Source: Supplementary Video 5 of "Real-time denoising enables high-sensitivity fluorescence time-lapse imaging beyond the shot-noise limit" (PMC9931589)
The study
The authors develop software that processes noisy fluorescence time-lapse recordings, and test it on two-photon recordings from mice, zebrafish larvae and flies.

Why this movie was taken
It is the Drosophila test. Mushroom body neurons (Kenyon cells) of adult female flies (OK107-Gal4 > UAS-GCaMP7f) express the calcium sensor GCaMP7f (shown green to yellow; brighter when calcium rises). The head capsule was opened for imaging. According to the methods, two odours were given in random order, 5 s every 10 s; odour times are not marked in the frames seen. Single plane, 30 Hz, about 33 ms per frame. After a title card, three rows show the same field: raw low-photon recording (top), the same recording processed by DeepCAD-RT (middle), and a simultaneous recording with about ten times more photons (bottom, reference). Right column: magnified view of the yellow box. Scale bars 10 µm (left) and 5 µm (right). Clock in seconds, 189.84 s in the last frame; playback speed relative to real time is not stated.

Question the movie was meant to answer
How do the cells and their calcium signals over time compare between the raw, processed and tenfold-photon recordings?

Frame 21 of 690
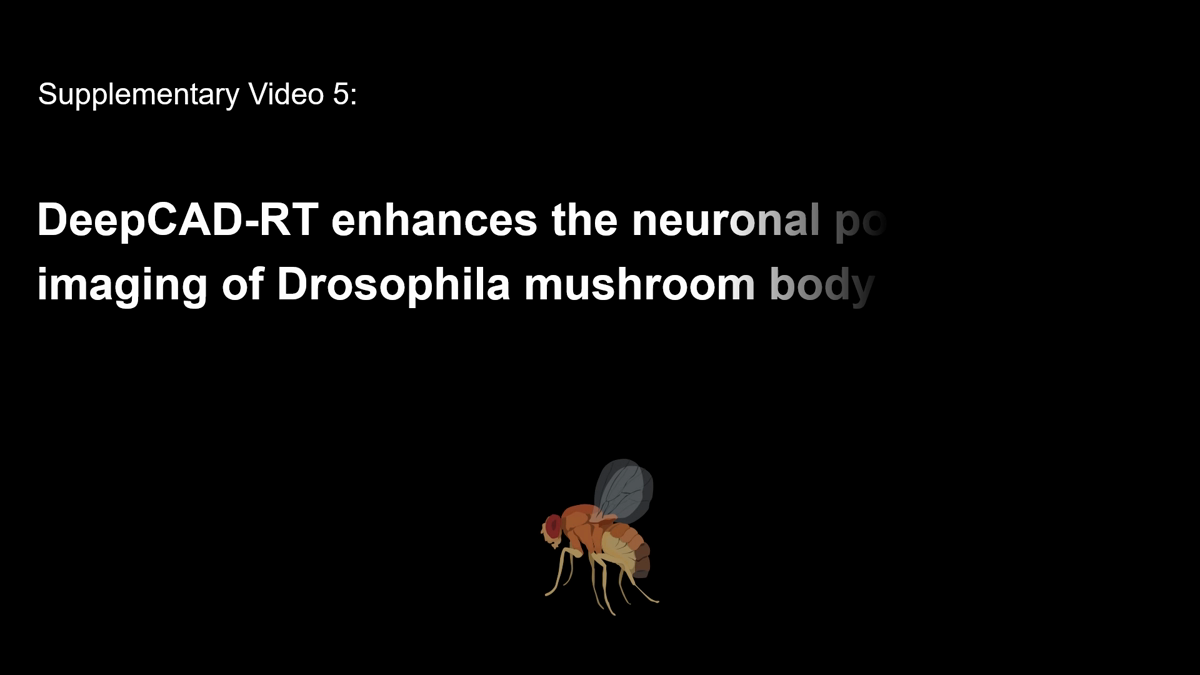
The system is the mushroom body of an adult female fly, the brain centre that turns odours into patterns suited to learning. From other work, about 2,000 Kenyon cells per hemisphere pack their small cell bodies around the calyx, where each extends a few claw-like dendrites onto the boutons of olfactory projection neurons. A Kenyon cell usually spikes only when several of its inputs fire together, and the inhibitory APL neuron damps the whole population, so a given odour typically recruits only about a tenth of the cells. Their axons run through the peduncle to the lobes, where dopamine adjusts the synapses onto output neurons.

OK107-Gal4 drives GCaMP7f in nearly all Kenyon cells. Calcium entering through synaptic receptors and voltage-gated channels brightens the sensor, which follows spiking indirectly and fades over a fraction of a second or longer. Odour pulses should therefore produce brief transients in scattered cells, and the test is whether denoising recovers the cells and their time courses as the tenfold-photon recording shows them.

The neurons' state cannot yet be read: this frame is a title card with a drawn fly, so neither resting fluorescence nor an odour response is visible.

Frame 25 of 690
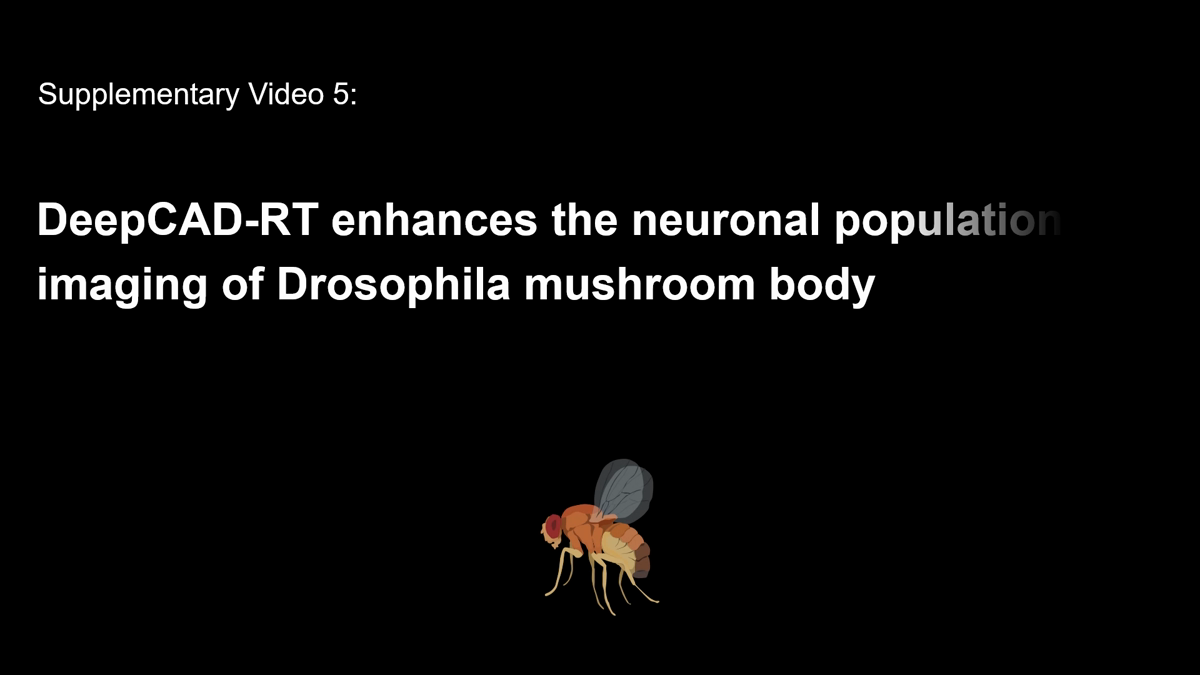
The Kenyon cells are still out of view: the title card is only finishing its text, so this interval says nothing about their resting calcium or their odour responses.

The title does name the level of the system at stake, the neuronal population. In other work, a Kenyon cell's odour identity lies in which sparse set of cells fires, so a reader downstream, such as a mushroom body output neuron, depends on the combination rather than on any one cell. That makes photon noise a biological problem here. Kenyon cell bodies are only a few micrometres across and tightly packed, so each yields few photons per 33 ms frame, and a noisy recording could hide a weakly responding cell or blur it into a silent neighbour. The title's claim of improvement remains to be judged against the tenfold-photon reference once the cells appear.

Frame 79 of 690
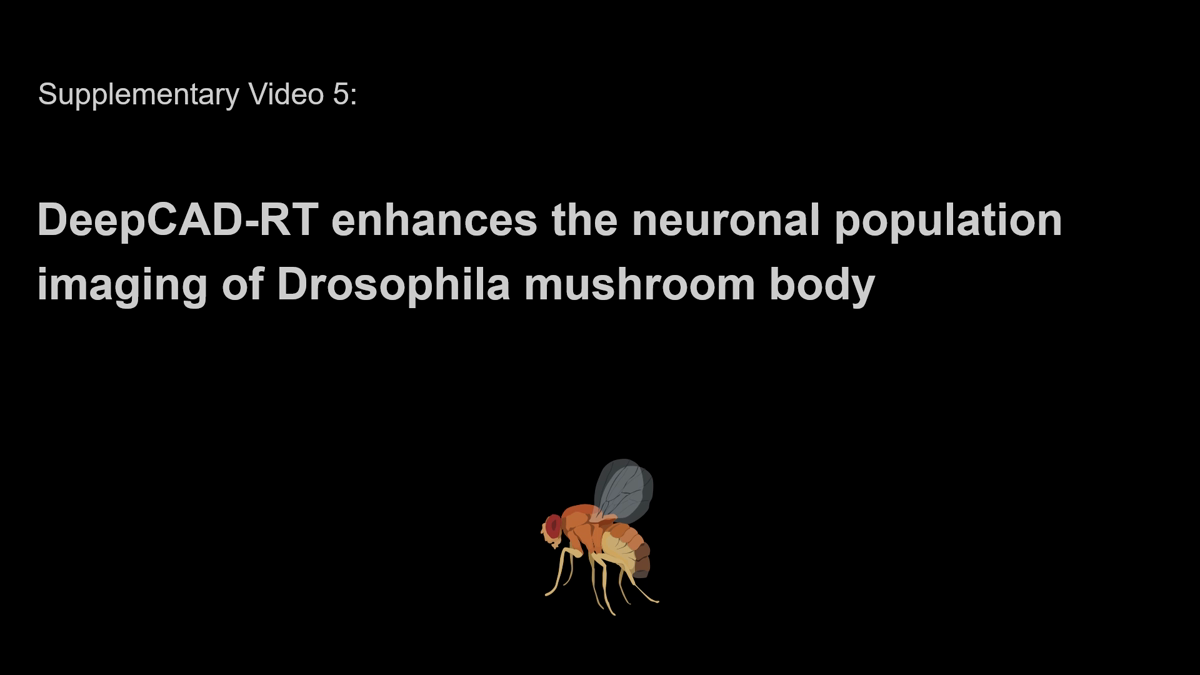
The Kenyon cells have still not been shown: the title card completes and begins to fade, so this interval carries no calcium signal and neither supports nor weakens the expectation of sparse odour responses.

When the cells appear, their resting state should come first. From other work, Kenyon cells spike rarely without odour, and GCaMP7f keeps some fluorescence at resting calcium, so quiet cell bodies should be dim but visible, probably with darker nuclei because the sensor is largely kept in the cytoplasm. A real response should then brighten a whole cell over many consecutive 33 ms frames and appear in the tenfold-photon recording too, whereas photon noise should change independently from frame to frame.

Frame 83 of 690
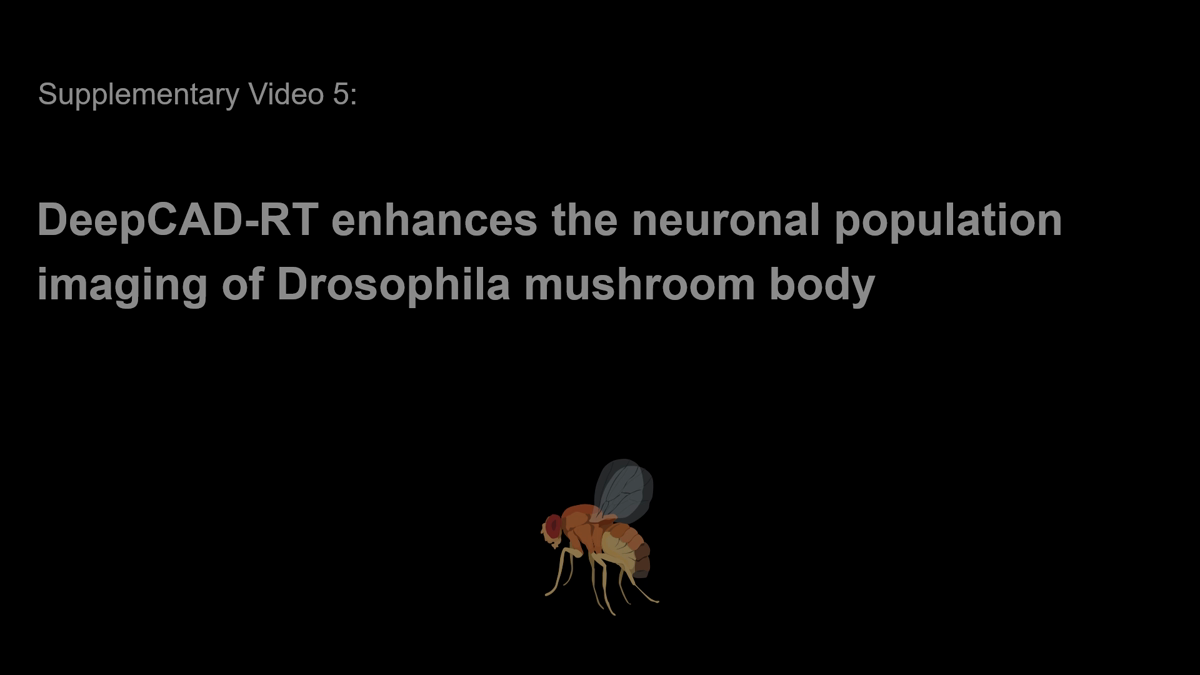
The Kenyon cells remain out of view while the title card fades, so this interval reports nothing about their calcium, and the dimming is a video transition rather than a fall in GCaMP7f fluorescence.

One more distinction will matter once the cells appear. A living fly's brain moves as its muscles and air sacs pull on it, and in a single plane such movement can carry a cell body only a few micrometres wide in or out of focus, so that it brightens or dims without any change in calcium. Movement should shift or dim neighbouring cells together, whereas an odour should raise calcium in some cells and leave adjacent ones quiet. The tenfold-photon recording was made simultaneously, so it would share any movement; agreement with it can confirm that a brightness change is not photon noise, but cannot alone prove that it is neural.

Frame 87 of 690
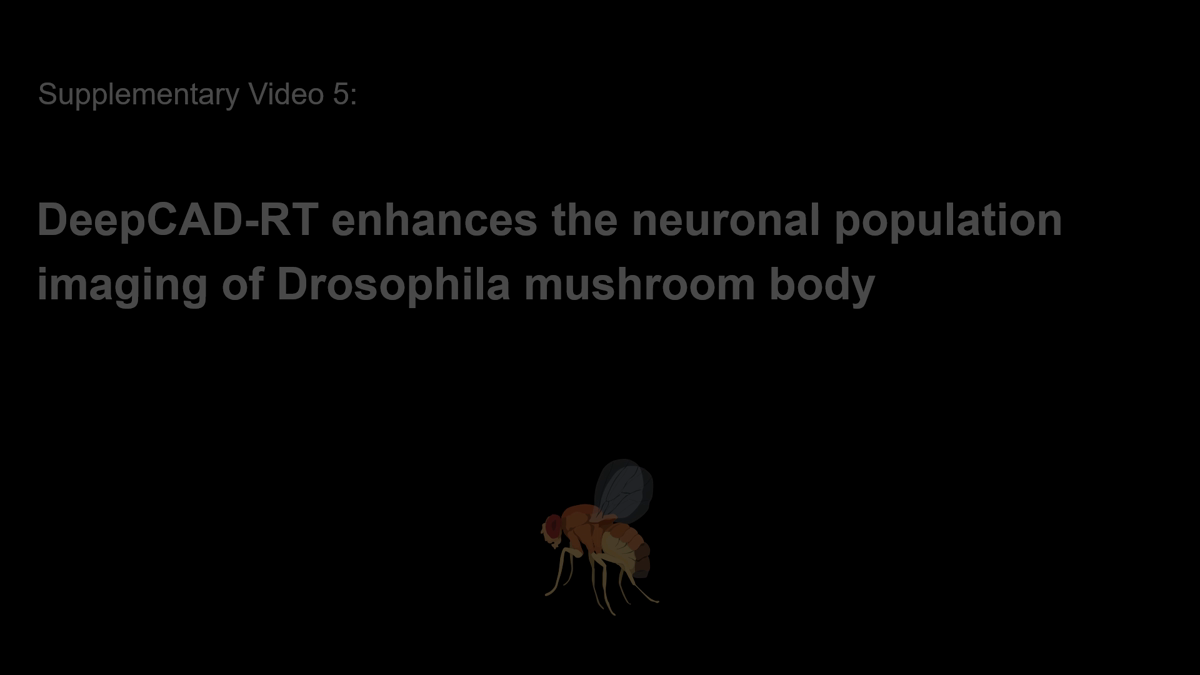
The Kenyon cells are still hidden while the title card fades further toward black, so this interval says nothing about their calcium and leaves the earlier expectations untested.

Where in the cell the signal arises will affect how it is read. From other work, a Kenyon cell's body hangs on a thin neurite, away from the dendritic claws that receive odour input and from the axonal site where spikes probably start. Calcium in a claw can therefore rise with synaptic input that never makes the cell fire, whereas a clear rise in the cell body more often accompanies spiking, though it is likely to be slower and smoothed. If the field contains cell bodies, scattered bright ones would be candidates for the sparse odour code; if it includes calyx, broader activity there would not contradict sparse firing.

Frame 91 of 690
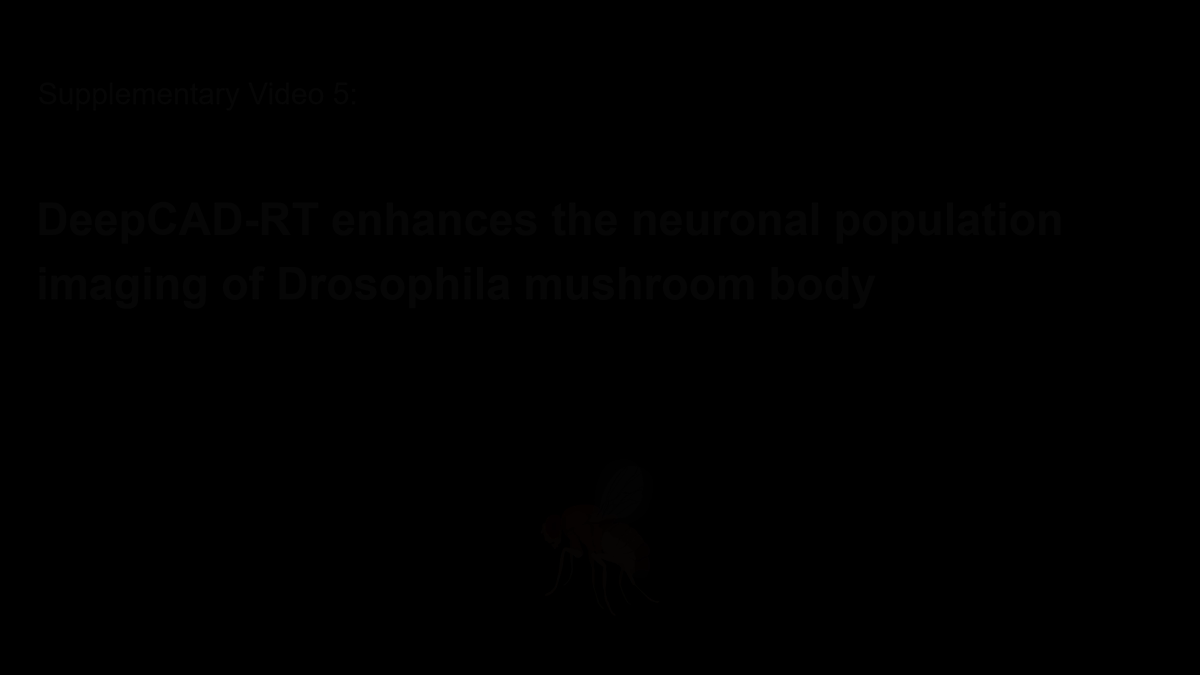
The Kenyon cells have still not appeared: the title card has faded almost to black, so the darkness says nothing about GCaMP7f or resting calcium.

Repetition will offer one more test once the cells are visible. Two odours are given in random order, so if each drives its own combination of projection neurons, a given Kenyon cell should brighten again on some pulses and stay quiet on others, and cells sharing an odour should rise together. In other work, Kenyon cells often fire only a few spikes, mostly near odour onset, and some also fire at offset, so calcium need not stay high through a 5 s pulse. The soma can also do the opposite: in some Kenyon cell bodies calcium stays raised for more than 20 s after the odour has gone (PMC5960692). Because odour times are not marked, a single bright cell could equally be firing spontaneously; recurrence in the same cells, at intervals fitting the roughly 10 s schedule, would make an odour response more likely.

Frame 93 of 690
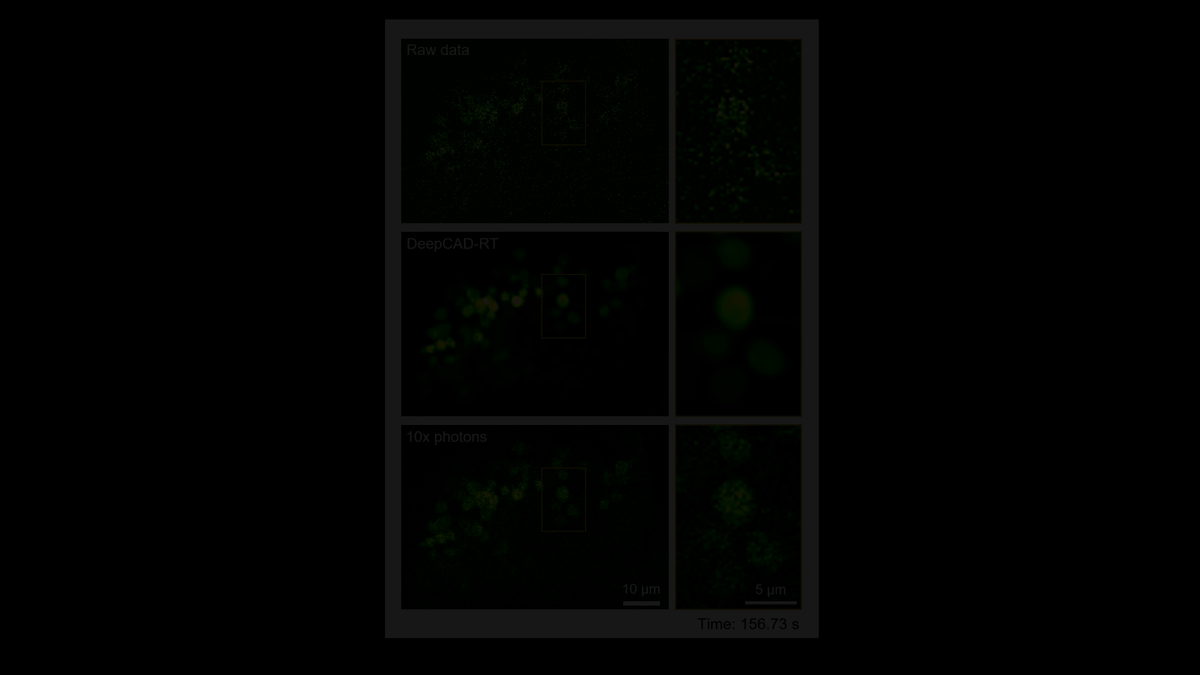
The Kenyon cells are now in view, and the field is mainly their cell bodies: round somata about 4 µm across, gathered in a loose arc, probably part of the rind around the calyx. GCaMP7f brightness differs strongly between neighbours, as sparse firing would allow, but at one moment (156.73 s) a bright cell could be responding, resting with more sensor, or simply better centred in the plane. The overall dimness is a video fade-in, not low calcium.

The somata look filled rather than ringed, so my expectation of darker nuclei is not borne out; probably the cytoplasmic shell is too thin to resolve, or some sensor enters the nucleus.

In the box, the raw recording gives speckle clusters, while DeepCAD-RT outlines a bright central cell and several dimmer neighbours. The tenfold-photon reference confirms the central, upper and lower-right cells; the two faintest are less certain.

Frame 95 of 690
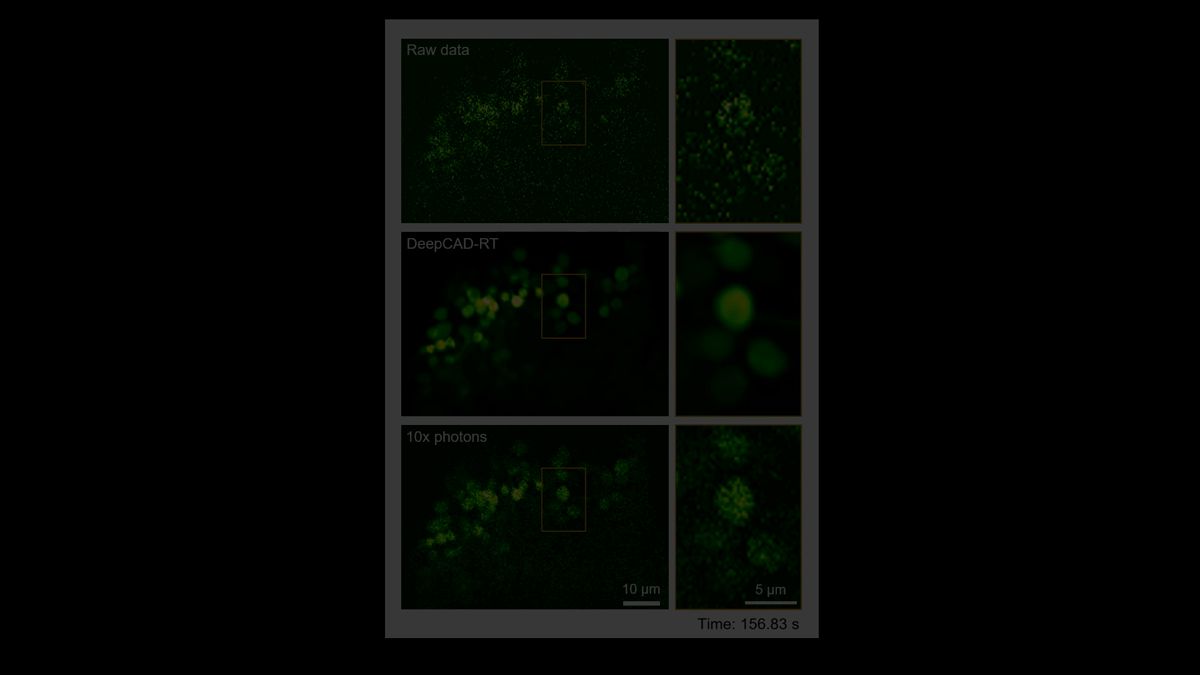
The Kenyon cells hold their calcium pattern over this tenth of a second: the same somata are bright and the same neighbours dim at 156.73 and 156.83 s, and the overall brightening is the video fading in. In the raw recording the speckles rearrange, yet they keep clustering where DeepCAD-RT and the tenfold-photon reference place cells, so the differences between cells are not photon noise. They could still reflect activity or sensor content, because GCaMP7f has a half-decay of roughly 0.3 s in other fly neurons (PMC10060165), so a recent response would fade only by about a fifth in this time.

The processed view also shows a faint thread leaving the bright central soma. It is probably that cell's primary neurite, the single process through which a fly neuron's soma connects to its dendrites and axon. The reference does not clearly show it in this frame, so it remains a candidate, possibly another cell's process passing by.

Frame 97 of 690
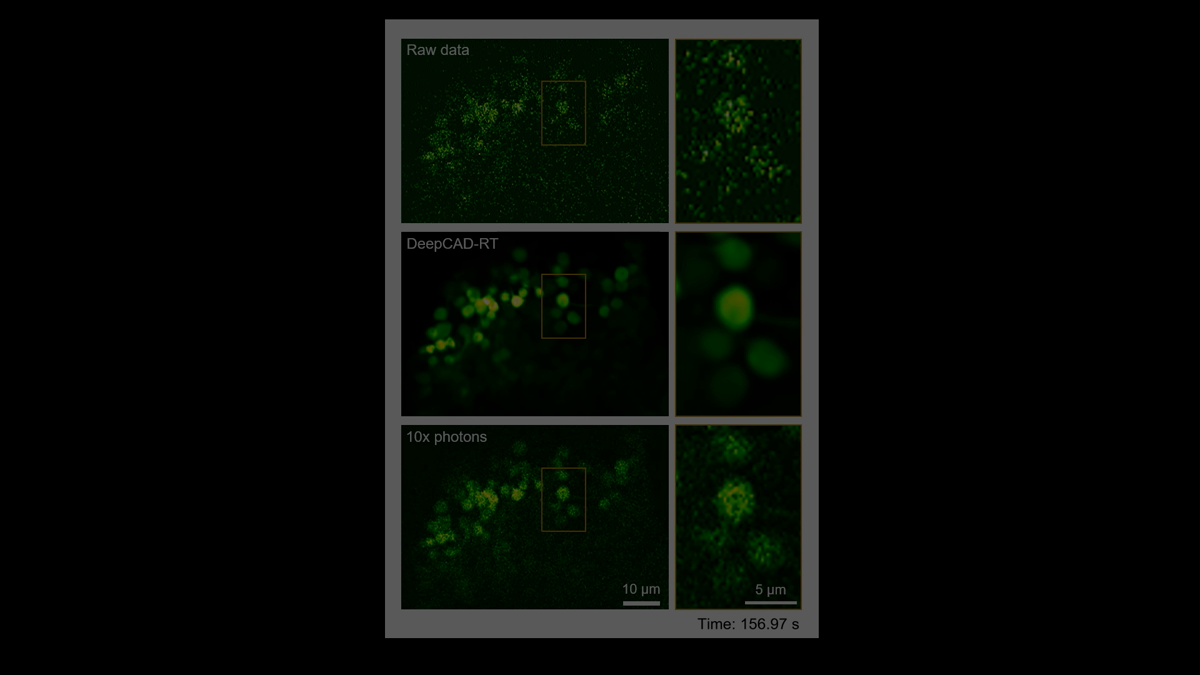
The Kenyon cells show no clear calcium change over these 0.14 s: the same somata stay bright and the same neighbours dim, and all three recordings brighten together because the video is still fading in. An odour-driven onset can raise GCaMP7f within about this time, so no visible cell seems to be entering a strong response, although a sustained response or a slow decay would look just as steady.

In the tenfold-photon reference, a faint patch lies where DeepCAD-RT draws the dim soma to the lower left of the bright central cell, making that neighbour more credible. The lowest one remains uncertain. The reference also hints at a darker middle in the central cell, as a sensor-poor nucleus would give, but this is within its speckle.

The thread persists in the processed view, but its attachment to the central soma is not resolved, so my earlier wording was too firm. Its persistence is weak evidence, because DeepCAD-RT draws on neighbouring frames.

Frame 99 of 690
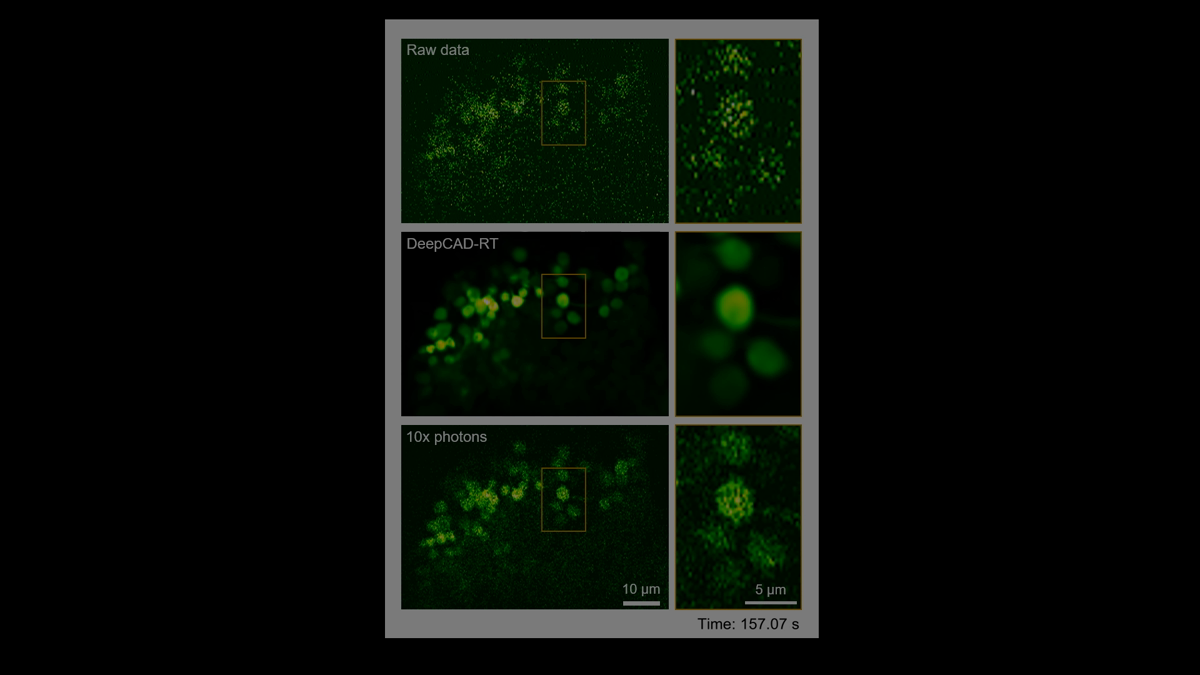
The Kenyon cells still hold the same calcium pattern after another 0.1 s: the same somata are bright and dim in the processed view and the tenfold-photon reference, and the shared brightening is the video fade-in. No soma visibly starts a response, and none shifts against its neighbours, so tissue movement is not altering the comparison here. About a third of a second of steadiness since the cells appeared makes a brief, fast-decaying transient less likely for the bright cells; sustained calcium or simply more sensor still fits.

The darker middle hinted at in the central cell is gone from the reference, where the soma now looks filled, so that hint was probably photon speckle and gives no support for a sensor-poor nucleus. The dim lower-left neighbour again has a faint patch in the reference, strengthening the case that it is a real cell; the lowest remains unconfirmed.

